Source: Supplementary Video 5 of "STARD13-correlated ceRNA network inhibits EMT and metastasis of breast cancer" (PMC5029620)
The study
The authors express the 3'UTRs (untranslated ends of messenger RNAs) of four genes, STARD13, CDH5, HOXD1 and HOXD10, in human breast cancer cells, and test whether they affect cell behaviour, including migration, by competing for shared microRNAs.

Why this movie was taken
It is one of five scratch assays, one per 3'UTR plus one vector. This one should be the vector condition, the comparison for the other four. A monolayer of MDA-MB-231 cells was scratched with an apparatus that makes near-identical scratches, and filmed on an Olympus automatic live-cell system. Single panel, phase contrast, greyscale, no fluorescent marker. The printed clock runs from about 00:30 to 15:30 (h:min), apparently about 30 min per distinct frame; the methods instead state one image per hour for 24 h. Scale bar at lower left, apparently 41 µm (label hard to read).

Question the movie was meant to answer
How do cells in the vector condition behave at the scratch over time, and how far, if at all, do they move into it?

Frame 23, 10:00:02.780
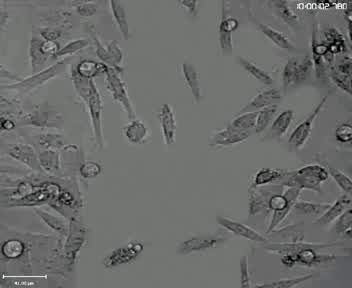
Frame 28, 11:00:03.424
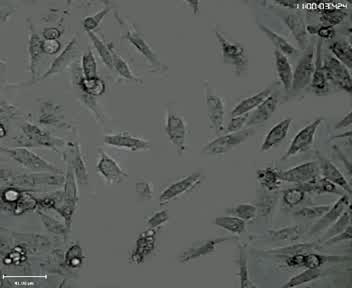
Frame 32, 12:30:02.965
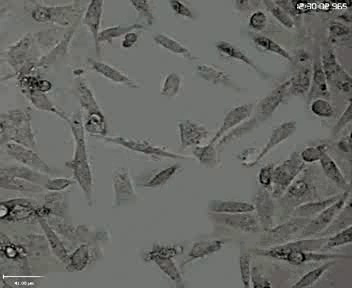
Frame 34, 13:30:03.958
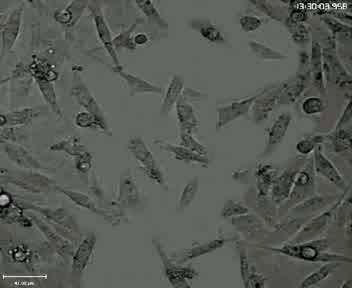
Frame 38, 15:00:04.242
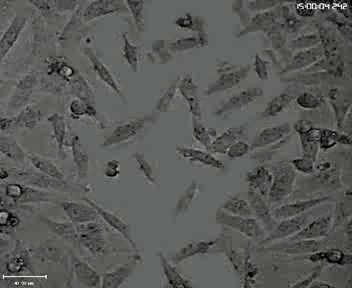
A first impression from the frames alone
From the 10:00 image on, isolated wound cells and parts of the margin repeat other cells of the same frame. Seen: several spindles in the wound match another cell of the same frame in outline, orientation and internal texture (10:00, 10:30, 11:00, 12:30, 15:30), and parts of the right margin repeat one another late on. Some supposed immigrants appear with no approach. Another movie of the set shows the 10:00 moment without several of them. Established: two living cells do not share granule-level texture. Inference: apparent wound filling and most late contacts are not a biological measurement. Cause unknown: compositing, file processing and codec block copying are all possible.

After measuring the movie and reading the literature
Copied cells fill the late scratch wound
In all nine pictures from 10 hours on, the probable control movie contains cells that are near-exact copies of other cells in the same picture, and its earlier part is the same field as the movie listed as HOXD1, shown there with a different clock.

Original microscope files were not available, so what follows describes the published pictures, not how they came about.

In a scratch assay the wound should fill because cells crawl in from the margins, each with its own outline and granules. In this movie, probably the vector control, that fails from 10:00. In 9 of 9 distinct images from 10:00 to 15:30, cells in the wound, and at 15:00 a patch of right margin, are near-exact repeats of other cells in the same picture. Each has at least two clusters of 20 or more matching windows sharing one displacement; before 10:00, 0 of 11 images reach 12. Zooms show the same granules, halo and processes. The displacements change with each image.

The best check is another movie. File s004, by order the HOXD1 3'UTR movie, shows the same field: 11 of the 12 distinct images up to 10:00 match at zero shift, correlation 0.92 to 0.985, against 0.08 at most for the other three movies. The 2:30 image does not match. From 4:30 on the s004 clock reads 2.4 times as late, in another typeface, so 10:00 here is 24:00 there. At that instant 4 of 4 extra spindles here are absent there, while 4 of 4 of their look-alikes are in both.

Video compression is an unlikely cause. The repeated texture is not in the preceding picture, and the repeats are in the first frame of each new image. Clean images compressed until visibly degraded gave clusters of 9 windows at most, while a deliberately pasted cell gave 50. In s005 at 24:00 a similar repeat is blocky and compression is less well excluded; s004 carries its own repeats at 16:48 and 21:36.

Some results limit the claim. One of 16 checked pairs scored only 0.77. Wound cover is higher here than in s004 already at 9:00, so the cover gap at 10:00 (0.355 and 0.259) is not all copying.

Seen: duplication within frames, and one field under two file labels. Inferred: compositing before encoding, and the treatment names. Unknown: who, why and how; pixels do not show intent.

The observation is confirmed; the interpretation is partly supported. Late filling cannot be measured from this movie, but movement into the gap before 10:00 is in both versions, and contacts were not tested. The paper cites the videos as evidence of reduced migration and the passages read mention none of this. Its transwell and lower-magnification wound data are separate and not judged. The kind of anomaly is well described for figures.

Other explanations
1. Codec block copying (about 3% for main; higher for s005 frame 41, which is blocky). Against: source texture absent from the preceding image, repeats in the first frame of each image, at most 9-window clusters when starved. Limit: ffmpeg is not the original encoder.
2. Similar living cells or sisters (under 1%). For: round cells do score high by chance (s002, s003). Against: granule identity, shared shifts, a whole-margin patch, absence from the twin picture.
3. Tile stitching or overlap (about 1-2%). Against: 2-5 displacements within one image, single-cell outlines, new displacements each time.
4. Cells erased from s004 rather than added to main (about 1% alone). It explains the absence but not why each of the four matches another cell in main.

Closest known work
Nearest, PMC4941872 (Bik et al. 2016; opened passages): Category I (same image for different conditions) and Category III (groups of cells duplicated within an image, 'stamping'). Same kinds of anomaly, in published figures. What is left is only this instance, in supplementary movies.
PMC5539263 (opened passages): algorithms for copied areas in still life-science images; same principle.
PMC8321314 (abstract only): copy-move detection in images and video, generic.
PMC12930235 (abstract only): retraction mentioning irregular scratch-wound images; a different paper.
PMC5977742 (opened, no match for video, wound, time-lapse or migration): later STARD13 ceRNA paper.
No correction or retraction of PMC5029620 was found in two PMC searches; sites outside PMC could not be checked.

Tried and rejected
Full-resolution scans were too slow and were replaced by a half-resolution search with refinement. Single-window NCC was rejected because edges and round cells exceed 0.85 by chance; shared displacement was required and other-movie clusters were inspected by eye. The first codec control hit a bitrate floor, so a starved one was run. Cover in the wound was tried as a measure of copying and is not clean, since main exceeds s004 before 10:00 too. A recount with copies removed was not done: after 10:00 there is no twin picture, so source and copy cannot be told apart. Late contacts and tracks of individual immigrants were not tested.

